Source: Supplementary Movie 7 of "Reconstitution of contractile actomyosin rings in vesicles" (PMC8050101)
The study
The authors enclose purified actin and actin-bundling proteins in cell-sized giant unilamellar vesicles made of the lipid POPC, with or without biotin–neutravidin links between actin and membrane, and examine how the actin organises and how it relates to the vesicle. There are no living cells.

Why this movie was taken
It tests the mechanical role of the enclosed actin. The vesicles are osmotically deflated (300 mM glucose outside), so their shape is not fixed by internal pressure, and they are imaged on a confocal microscope with increased laser power as the perturbation. Green is ATTO488-labelled actin (10% of the actin). The grey background is probably transmitted light, though the text does not say so. The paper mentions three example vesicles, apparently shown one after another. The bundling protein used here is not stated. A title card says 50 x real time; a later label says 100 x. There is no printed clock in the frames seen; the scale bar in the last example is 5 µm.

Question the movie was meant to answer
Do the actin signal and the shape of a deflated vesicle change during strong laser exposure, and if so, how and when?

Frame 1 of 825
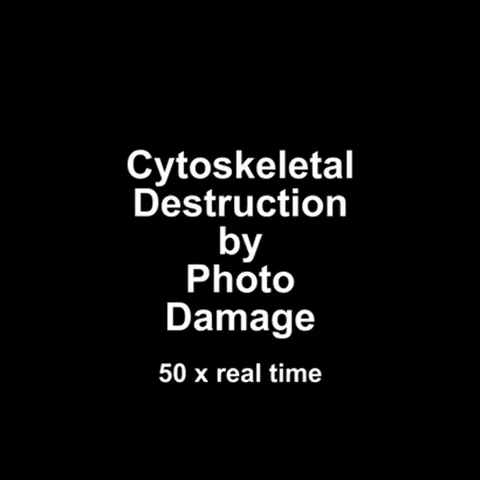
The system is a minimal cell mimic: purified actin and a bundling protein sealed inside a POPC vesicle, in some preparations tied to the membrane through biotin–neutravidin links. Actin polymerises into filaments and the bundler joins them into cables much stiffer than single filaments. A fluid lipid bilayer bends easily but resists stretching, so an inflated vesicle is held near-spherical by tension. Here the hyperosmotic outside medium has drawn water out, leaving spare membrane area, so bundles pressing on the membrane, or linked to it, could hold the vesicle in a non-spherical shape.

The experiment asks whether actin really bears that load. Strong laser light excites ATTO488 on a tenth of the actin; in other preparations, excited dyes generate reactive oxygen species that can sever filaments or damage crosslinks. If the bundles are a scaffold, their loss should let the membrane relax. Dimming alone would not prove this, because bleached dye can leave an intact but invisible filament; a shape change coinciding with signal loss would be stronger evidence, although light can also oxidise lipids and alter the membrane directly.

No vesicle is visible yet: the title card announces photodamage, the authors' interpretation, at 50 times real time, so the starting state of actin and membrane remains unknown.

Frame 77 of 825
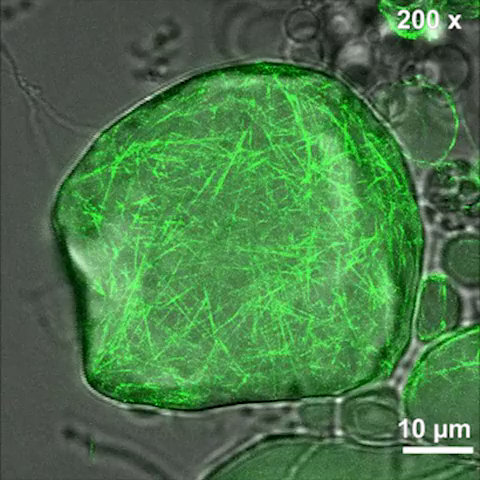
The actin is still a dense network of bundles, and the membrane around it is clearly not under enough tension to round up. The vesicle, roughly 50 µm across, has blunt corners, flattened sides and a shallow inward dent. A tense, inflated bilayer would not keep that dent, so it fits osmotic deflation. Straight bundles, many several micrometres long, cross one another, converge near one corner and run along the curved flank, as expected if stiff cables and the membrane constrain each other. The network is therefore a plausible scaffold, but one static view cannot show that it bears load: neighbouring vesicles crowd one side and could flatten it, although the dent faces open medium. The haze between bundles is probably unbundled or out-of-focus actin.

No destruction can be read yet, since this is the first vesicle view and has no earlier shape for comparison. This clip is labelled 200 times real time, so the title's 50 times does not apply here.

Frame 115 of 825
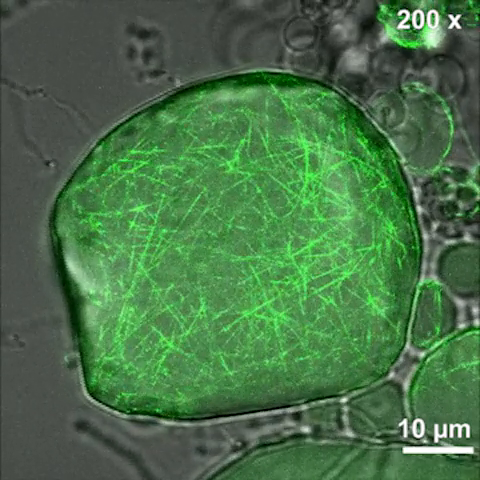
The vesicle is starting to relax as its bundle network thins and rearranges. The inward dent becomes shallower until that flank is almost straight, mostly in the second half of the interval, and the flank facing the neighbours curves more smoothly into the base. The blunt corner below the former dent remains, so the membrane is still far from spherical. Over the same period, bundles lining the curved flank and upper edge become sparser, and a long cable running down from the top fades into a thinner strand. Many straight bundles persist deeper inside in new positions, so the network is being remodelled rather than lost.

The diffuse actin haze stays comparatively bright, so uniform bleaching is a poor explanation. Light-induced severing or unbundling probably weakens the scaffold and lets the membrane smooth out, but the changing shape could also carry bundles out of focus. Because both changes are gradual and overlap, cause and effect cannot yet be separated. The vesicle and its neighbours also shift together, which is not deformation.

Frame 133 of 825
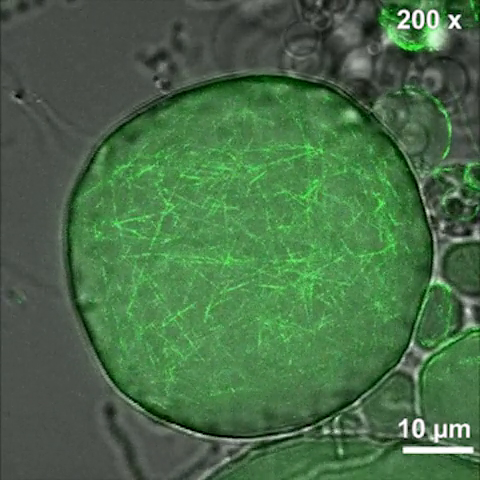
The vesicle loses its angular shape and becomes nearly round in cross-section as the bundle network thins and breaks up, as expected if the bundles had been resisting the membrane's bending elasticity or any remaining tension. The last of the dent flattens first and the base bulges outward while long bundles still cross the interior; the blunt corner then opens into a smooth arc. Near that corner, a crossing pair of cables persists but its arms shorten and fade.

The clearest thinning comes after the dent has gone, so the scaffold need not vanish before it yields. Probably a few severed filaments or lost crosslinks break its connectivity first, though bundles may also leave focus. The diffuse actin signal remains, perhaps fed by debundled filaments, so simple bleaching fits poorly. Bulging toward the neighbours weakens crowding as the cause of the flattened base. Light-altered lipids remain possible, and a round section does not prove a sphere: spare membrane may lie above or below.

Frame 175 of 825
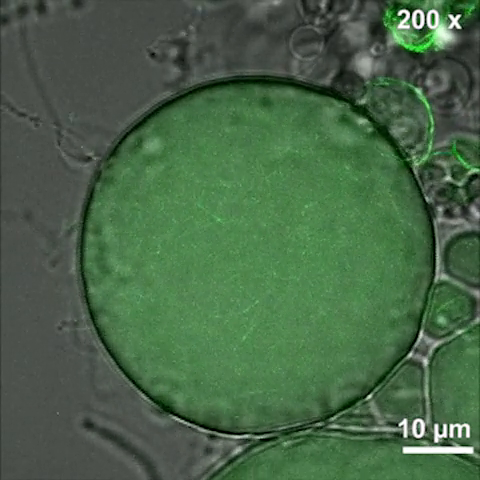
The bundle network now comes apart almost completely, and the vesicle settles into a nearly circular section. Cables shorten and thin fastest in the first half of the interval, and only a few faint strands remain. The last flattened stretch of the free flank rounds out early, while many bundles are still visible. The membrane therefore yields to a weakened network, and the final loss of bundles adds little further shape change. Only the side pressed against neighbours stays slightly flattened.

The diffuse actin signal becomes more even and dims by roughly 15%, whereas bundle contrast falls by about two-thirds. Bleaching alone would dim both alike, so the actin is probably dispersing into short filaments or monomers inside an intact membrane, with some bleaching as well, though bundles may also have sunk out of the focal plane. Other neighbours, the narrow vesicle and the large one below it, also lose their rim actin, so the damage reaches the wider exposed field. The adjacent small round vesicle keeps its actin rim, so disassembly is not uniform; its membrane-associated actin may be denser or better crosslinked. Without an unexposed control, light damage remains an inference.

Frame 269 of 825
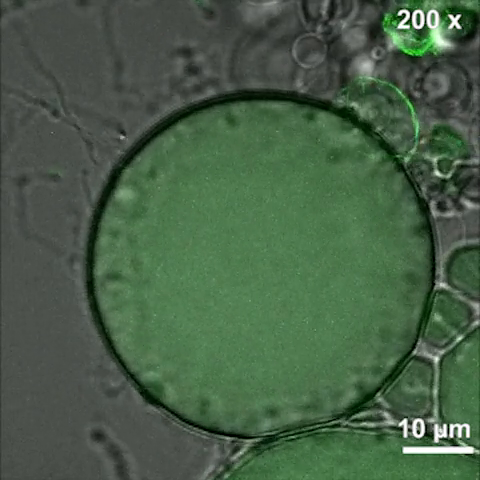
The vesicle loses its last resolvable bundles and holds its rounded shape without them. The remaining faint strands disappear in roughly the first half of the interval, leaving an even actin signal and no sign of bundles reforming. The released actin therefore does not rebuild the network under continued exposure, probably because filaments or crosslinkers are damaged, although filaments too thin to resolve may remain. The haze dims by about a fifth, which is probably bleaching, but its persistence shows the membrane still retains actin.

The cross-section narrows by only a few percent while its dark transmitted-light rim thickens, so a focus shift or a small change in height is as likely as further water loss. The side touching neighbours stays flattened after the bundles have gone, so contact, rather than a visible bundle scaffold, probably shapes it. The small adjacent round vesicle still keeps its actin rim, almost unchanged, so actin there continues to outlast the lumenal network.

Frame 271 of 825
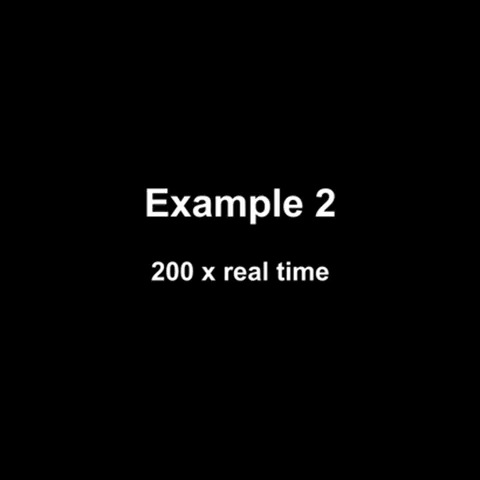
The first vesicle's record ends with its bundles gone and its membrane rounded, and a title card now introduces a second example, so the actin signal vanishes here because of an edit, not because the vesicle burst or its dye bleached.

A second vesicle matters because one case cannot separate scaffold failure from coincidence: in the first, shape change and bundle loss overlapped, and neighbours pressed on one side. If another deflated vesicle also starts non-spherical and relaxes as its bundles weaken, a load-bearing network becomes more convincing, especially if the membrane again yields before the last bundles disappear. Relaxation while bundles stay intact would instead point to light acting on the lipids or to water movement. The clip is also labelled 200 times real time, so the pace can be compared directly, although differences in laser dose, vesicle size or bundle density could still alter it.

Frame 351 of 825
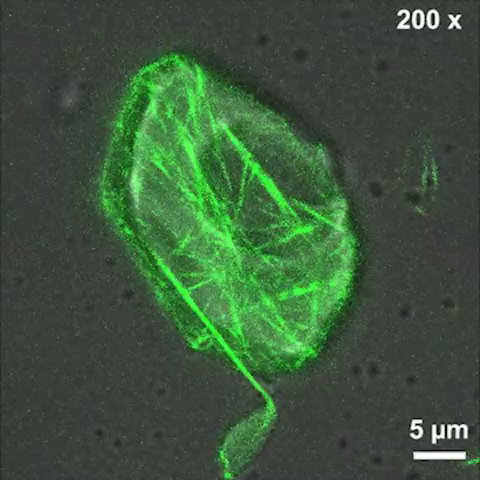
The second vesicle is a deflated membrane bag apparently stretched over a coarse frame of actin bundles, and because no neighbours press on it, crowding cannot explain its shape as it might have in the first example. It is elongated, about 35 µm long by the clip's scale bar, with blunt corners and uneven flanks where a bare deflated membrane would usually be smoothly curved. Thick straight cables cross the interior, some ending near the corners, and an actin layer follows much of the edge, perhaps membrane-bound.

The most telling structure is a long cable that follows one flank and leaves the main body inside a narrow protrusion, ending at a small actin-filled lobe. Spare area and low tension make such a tube cheap to extend, so a stiff bundle can probably hold it out, much as bundles support filopodia. If this bundle bears load, damage should let the protrusion bend or retract. This first view gives no earlier shape, so neither relaxation nor bundle loss can be judged yet.

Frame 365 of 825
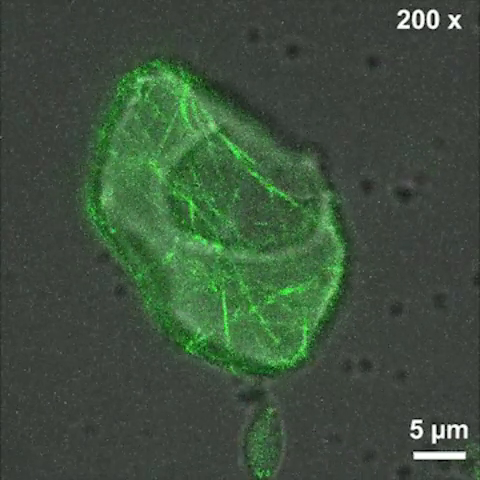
The second vesicle loses much of its cable network before its main body rounds up. The long cable supplying the protrusion weakens, then disappears from both flank and neck in mid-interval, while interior cables thin and fragment. The lobe responds: it swings from tilted to upright and becomes a smoother oval with dispersed actin, but it does not clearly retract. The cable therefore probably set its angle, while a tether too thin to resolve may still hold it.

The main body stays elongated and angular, and the dent in one flank even deepens. Inside, a darker, actin-poor region changes from a polygon framed by cables into one with a smoothly arched border, perhaps an infolded patch of spare membrane relaxing as the cables yield. The surviving cable beside it and the remaining edge actin may still carry load. A focus shift could hide some cables, especially since actin strands outside the vesicle fade too, but it would not easily explain the lobe's turn.

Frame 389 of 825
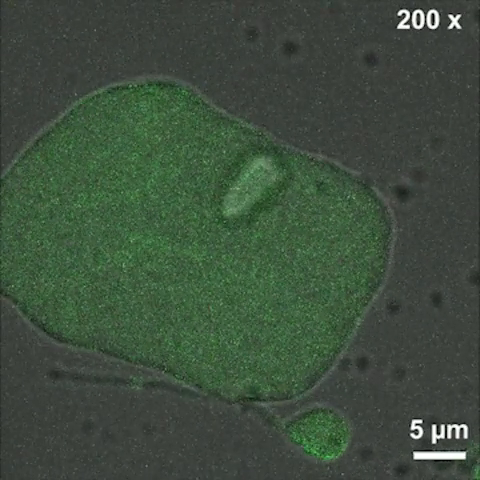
The second vesicle collapses and spreads once its actin frame has failed. The remaining cables thin to traces while the body keeps its elongated, infolded shape; only then do the flanks advance, through a pointed corner on one side, until the section has grown by at least half and leaves the field. In the first vesicle yielding began amid many bundles; here the main shape change follows their loss, and the fading edge actin may have been the last restraint.

The actin-poor region shrinks as the flank dent opens, supporting the idea of infolded spare membrane. A small bud beside the dent, visible once the cables weaken, stays nearly in place while the advancing flank overruns it. What is left of the actin-poor region becomes a rod joined to this bud and then a short oval, probably a membrane pocket lying over or under the body.

The membrane does not round up: it probably flattens onto the glass, although oxidised lipids or water entry could also enlarge the section. The lobe rounds and swings sideways, still tethered. It stays brighter than the body, so a thinner layer of actin, or some leakage, explains the body's dimming better than bleaching alone.

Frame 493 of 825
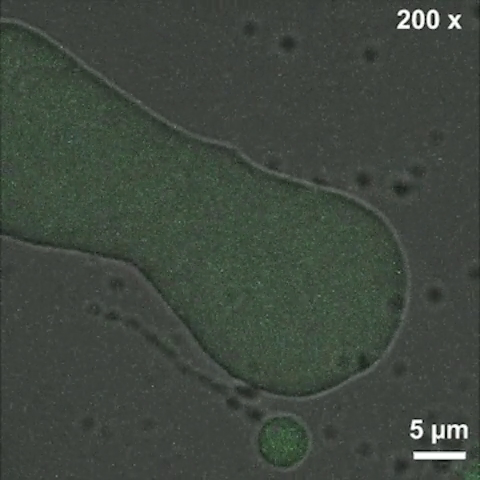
The second vesicle, now without a visible actin frame, behaves as a floppy membrane with spare area and takes a bud back into its body. Early on, the oval that overlapped the body emerges beside the flank as a round, actin-containing bud. Its contact then opens into a neck, the neck widens, and the bud flattens into a broad shoulder. It was probably connected throughout by a closed or unresolved neck, although fusion of a separate compartment cannot be excluded. The shoulder then smooths away, and a waist slowly forms behind a rounded end. Deflated vesicles without actin are known to adopt such dumbbell shapes because they lower bending energy at fixed area and volume, so losing the scaffold need not produce a sphere. The edges both advance and retreat, which weakens my earlier idea that the membrane flattens firmly onto the glass.

The small lobe becomes nearly spherical early and stays so, its shape probably now set by membrane tension. The thin strand beside the body breaks up into a row of beads, perhaps a membrane tube pearling after losing its actin core. Body and lobe both dim, the body by about two-thirds, so bleaching now probably contributes more than I suggested, though the lobe stays brighter. No bundles reform.

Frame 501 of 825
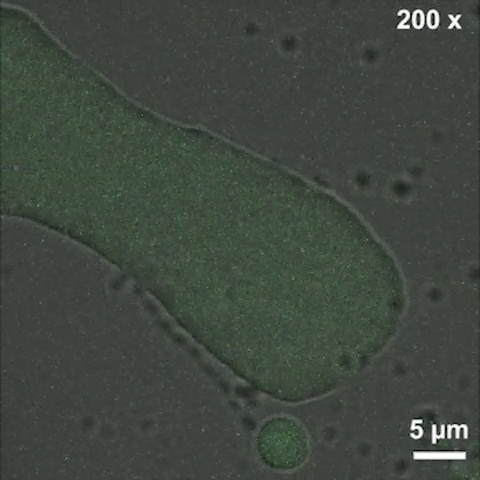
The scaffold-free vesicle keeps changing shape, its waist relaxing from a sharp pinch into the gentle bend of a curved, blunt-ended tube. The flank facing the bead row first loses its corner and advances outward, then flattens beside the rounded end, while farther back it retreats. The opposite shoulder also draws inward, so the end narrows as the waist fills. One side gains what another loses, so lumen and spare membrane are probably being redistributed at low tension, with no need for a large volume change. Flow, or parts of the vesicle out of view, could also push the body.

The dumbbell I described was therefore transient, not a settled minimum of bending energy.

The beaded strand swings toward the advancing flank and comes to lie along it, so it is flexible, as expected of a membrane tube without a stiff actin core. The lobe stays round and in place. Actin remains diffuse and bundle-free, with little dimming, so these movements need no visible network.

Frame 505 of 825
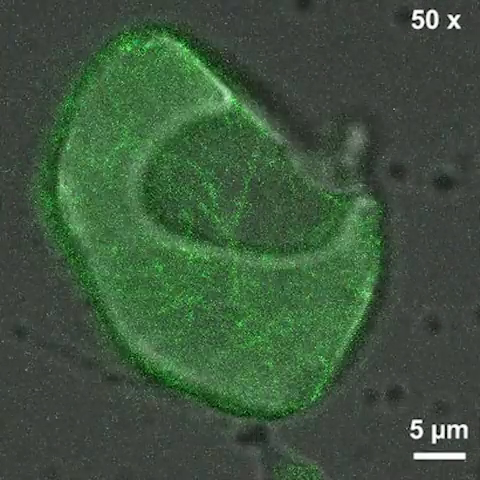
The actin has not rebuilt its bundles here. The record cuts to a new clip, labelled 50 times real time, of a vesicle that is still folded and holding a residual frame. It is the second vesicle again, shortly before it collapsed: the elongated body, flank dent with its small bud, arched actin-poor region and tethered lobe all match, enlarged by about a quarter. The scale bar was not enlarged with them, so absolute sizes in the two clips disagree.

Because this is a replay, the stronger actin signal means an earlier state, not recovery from bleaching. Most thick cables are already gone, leaving an actin-rich edge and thin, broken strands. Some strands run across the border of the actin-poor region, so it is probably a deep fold with a thin lumen above or below it, rather than an empty gap.

The body keeps its angular, indented outline, so edge actin could be the remaining restraint. At a quarter of the previous playback speed, the clip may show whether that edge fails before the membrane moves; nothing shifts yet.

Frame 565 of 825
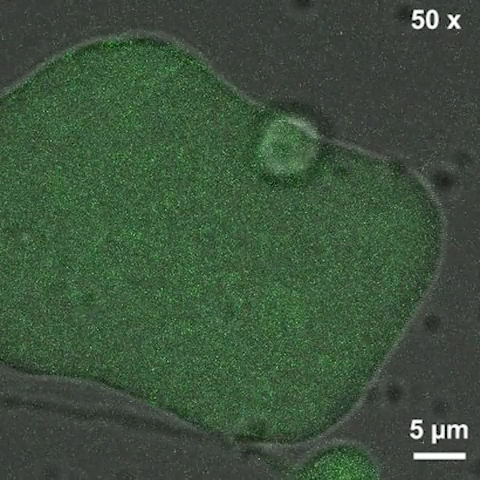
The vesicle's last actin frame fails and its folded membrane opens out, the same collapse as before replayed at a quarter of the speed. The order is now clearer. Strands crossing the fold fade first, while the outline largely holds and one flank only sharpens into a corner. Then, in a short mid-interval burst, that flank surges outward, a shoulder pushes out beside the bud and the dent closes. Patches of edge actin survive into this burst and fade afterwards, so the edge probably gives way locally rather than disappearing first.

The bud stays nearly in place while the advancing flank engulfs it. The actin-poor region shrinks to a rod joined to it, which then shortens into a sphere, as membrane tension would favour. The sphere contains actin signal, so it is not simply a pocket of outside medium.

The body's dimmer, even actin and thinner transmitted-light rim suggest flattening, though bleaching may contribute.

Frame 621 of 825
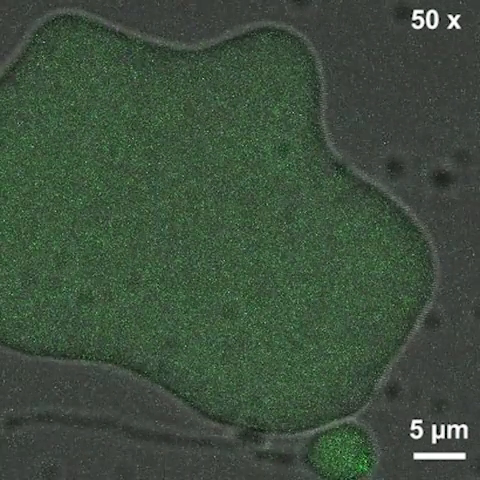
The bundle-free vesicle takes a membrane bud back into its main body, showing in more detail how spare area stored in a bud can be released without a visible actin frame. The sphere that overlapped the body emerges beside the flank as an external bud, about 5.5 or 7 µm wide depending on which clip's scale bar is right, and sits there for nearly half the interval. Then its contact opens into a narrow neck, the neck widens quickly, and the bud flattens into a broad shoulder. The bud was probably connected all along by a closed or unresolved neck, which opened as tension or membrane curvature changed; fusion of a separate compartment cannot be excluded. Its actin signal resembles the body's, which fits a shared lumen. Because it first overlapped the body and then slid clear, it probably lay over or under the body rather than inside it.

The brighter lobe loses its tapered tail and becomes round, as membrane tension would favour. The body's actin dims gradually, by about a quarter, probably mainly by bleaching, and no bundles return.

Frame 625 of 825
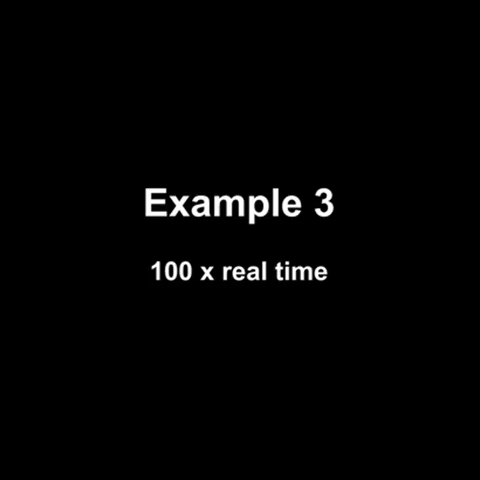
The second vesicle's record ends with its membrane still lobed and its actin diffuse and unbundled, so its actin signal vanishes here only because a title card introduces a third example. The 50 times clip therefore added no new vesicle, only a slower view of the second one's collapse.

The two vesicles share the loss of bundles and of the shape held with them, but not the outcome: the first became nearly round, while the second turned floppy and kept changing shape. Probably the second had more spare membrane for its volume, so losing the scaffold released it without setting a single final shape.

A third vesicle can test whether yielding again accompanies network failure, and whether internal bundles or edge actin give way first. It plays at 100 times real time, so its apparent pace must be rescaled before comparison.

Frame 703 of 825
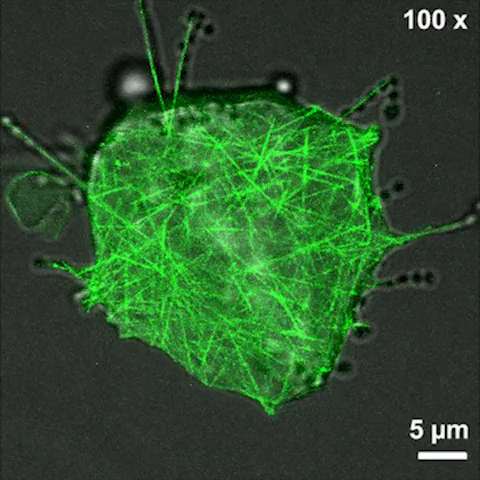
The third vesicle still has a dense actin scaffold, and its membrane is apparently draped over it like a tent. The body, about 30 µm across, has pointed corners where bundles converge, with straight or inwardly curved membrane between several of them. A bilayer pulled between stiff supports takes this form, although adhesion to the glass at those points could also contribute. So many bundles in one focal plane suggest a flattened vesicle or a cortex-like layer against the membrane.

Several narrow protrusions contain straight actin, and one rises from a conical base fed by converging bundles, so bundles probably push out or hold these tubes. Beads cluster near some tips, and one tube carries a bead row with actin visible mainly near its base. This fits the earlier idea that tubes pearl where they lack a stiff actin core.

With only a title card before it, this view cannot show whether damage has begun. The protrusions and inward-curved edges are the features to watch.

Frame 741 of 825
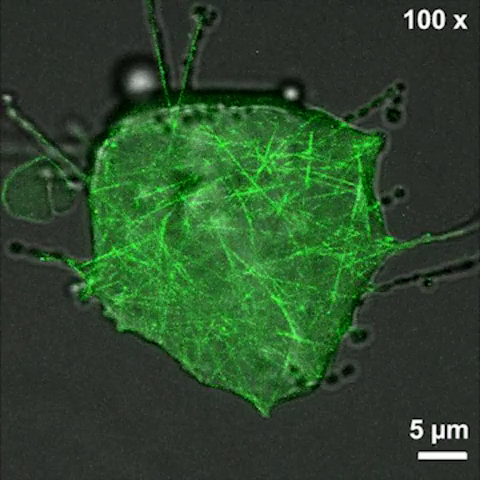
The third vesicle loses much of its bundle network while still holding its tent-like shape, so the load probably rests on the remaining bundles, tip anchors or adhesion to the glass. Cables thin steadily through the interval, losing about 40% of their contrast. The loss is greatest along the lower flank on the neighbour's side, where cables turn into speckled haze, while bundles near the opposite side corner survive best. As the haze between bundles dims by only about an eighth, this again looks more like severing or debundling than bleaching alone.

The membrane keeps its main corners and inward curves, and its section hardly changes in size, but the ragged edge between two corners smooths, as expected if small supports fail first.

Late on, the bead row with actin mainly near its base becomes a much longer, straighter tube, and the tube on the opposite side also lengthens. Actin is unlikely to push the first; beads may be unfolding into tube, or spare membrane flowing out, although flow or focus could contribute. The small neighbour also becomes rounder in outline, with a membrane fold across it, and keeps a dimmer actin rim.

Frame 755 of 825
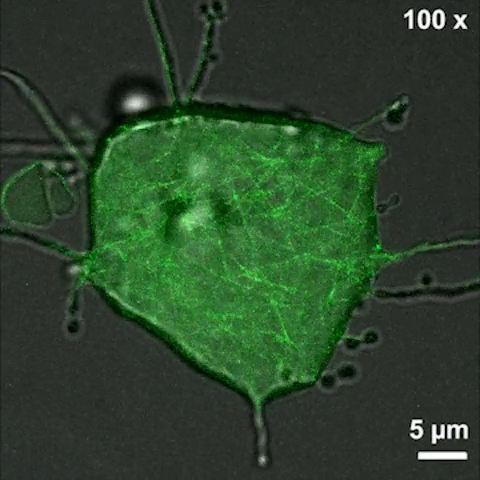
The third vesicle loses much of its remaining bundle network steadily, yet its membrane still does not round up. Instead it stays angular, with smoother, straighter flanks between several old corners, while its section shrinks by nearly a tenth and membrane appears to pass into tubes. Cables shorten and fade into bright haze, again favouring disassembly over bleaching alone; bundles at the side corner away from the neighbour last best.

At the lowest corner, where bundles had converged, a thin tube appears about halfway through and lengthens to several micrometres while its conical base draws inward. Its tip advances about 5 µm, so it is not just a tether left behind by a retreating edge, and its weak actin signal makes pushing by a bundle unlikely. Spare area, perhaps increased by light-altered lipids, probably feeds it, although flow or a tube moving into focus could contribute.

A straight, actin-filled tube on the upper edge becomes crooked and beaded as its core fades, which strengthens the pearling idea. Tubes at both side corners also extend, so my emphasis on bundles holding these protrusions was too strong: actin may start or straighten them, but they persist without much of it.

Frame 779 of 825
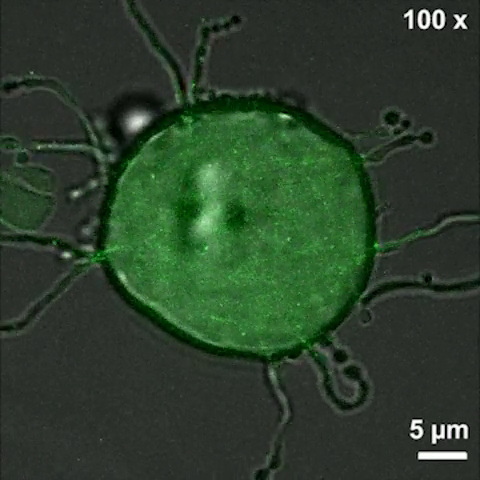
The third vesicle finally gives up its tent-like shape and becomes nearly round as its actin scaffold falls apart. The lowest corner yields first and draws up into a smooth base while many interior bundles remain; by mid-interval most bundles have thinned to short strands, and the upper corner away from the neighbour then opens. As in the first vesicle, yielding overlaps network failure rather than waiting for complete loss. The last bundle remnant converges on the side corner facing the neighbour, among the last to round. Glass adhesion at the corners now looks less likely, since they retreat freely.

The section shrinks by roughly a sixth and its transmitted-light rim thickens, so the body has probably become taller. Spare membrane seems to enter tubes: those at the base and lower flanks lengthen, and one curls into a hook, as expected without a straight actin core. This outlet may explain why the body rounds while the second vesicle stayed floppy. The haze between bundles barely dims as the strands vanish, which again favours dispersal over bleaching.

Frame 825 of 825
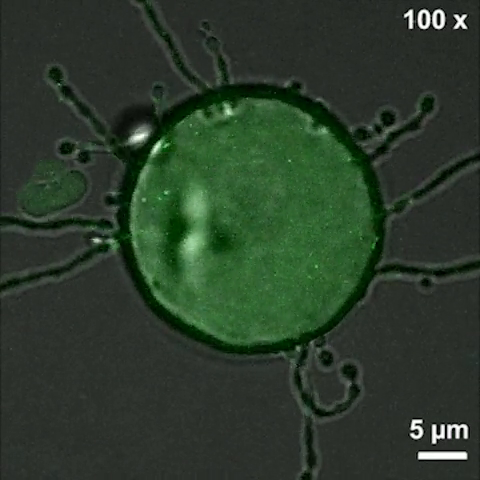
The third vesicle settles into an almost circular section as its last actin bundles disappear, while its membrane tubes remain. The section's size barely changes, so most of the relaxation was already over. Short interior strands fade gradually into an even haze, and the remnant at the corner facing the neighbour lasts longest, shrinking to a faint trace at the rim. That corner flattens into the arc, yet its two tubes stay attached. A few bright specks persist, probably actin aggregates or bundle fragments.

The opposite tube loses most of its actin core without retracting, and the hook opens into a looser curve, so these tubes persist as flexible membrane and probably store the spare area. Some shorter ones end in beads, as pearling would produce.

Across all three examples, shape loss accompanies network failure, supporting a load-bearing scaffold, while the final shape probably depends on where spare membrane goes. The haze dims by about a fifth here, so some bleaching accompanies the disassembly. This movie has no actin-free or unexposed vesicle, but in fascin–actin vesicles from other work prolonged light likewise dissolved bundles and restored roundness, and actin-free vesicles kept their shape (PMC7680900). Direct light damage to the lipids is therefore less likely as the main cause, though it remains possible here.

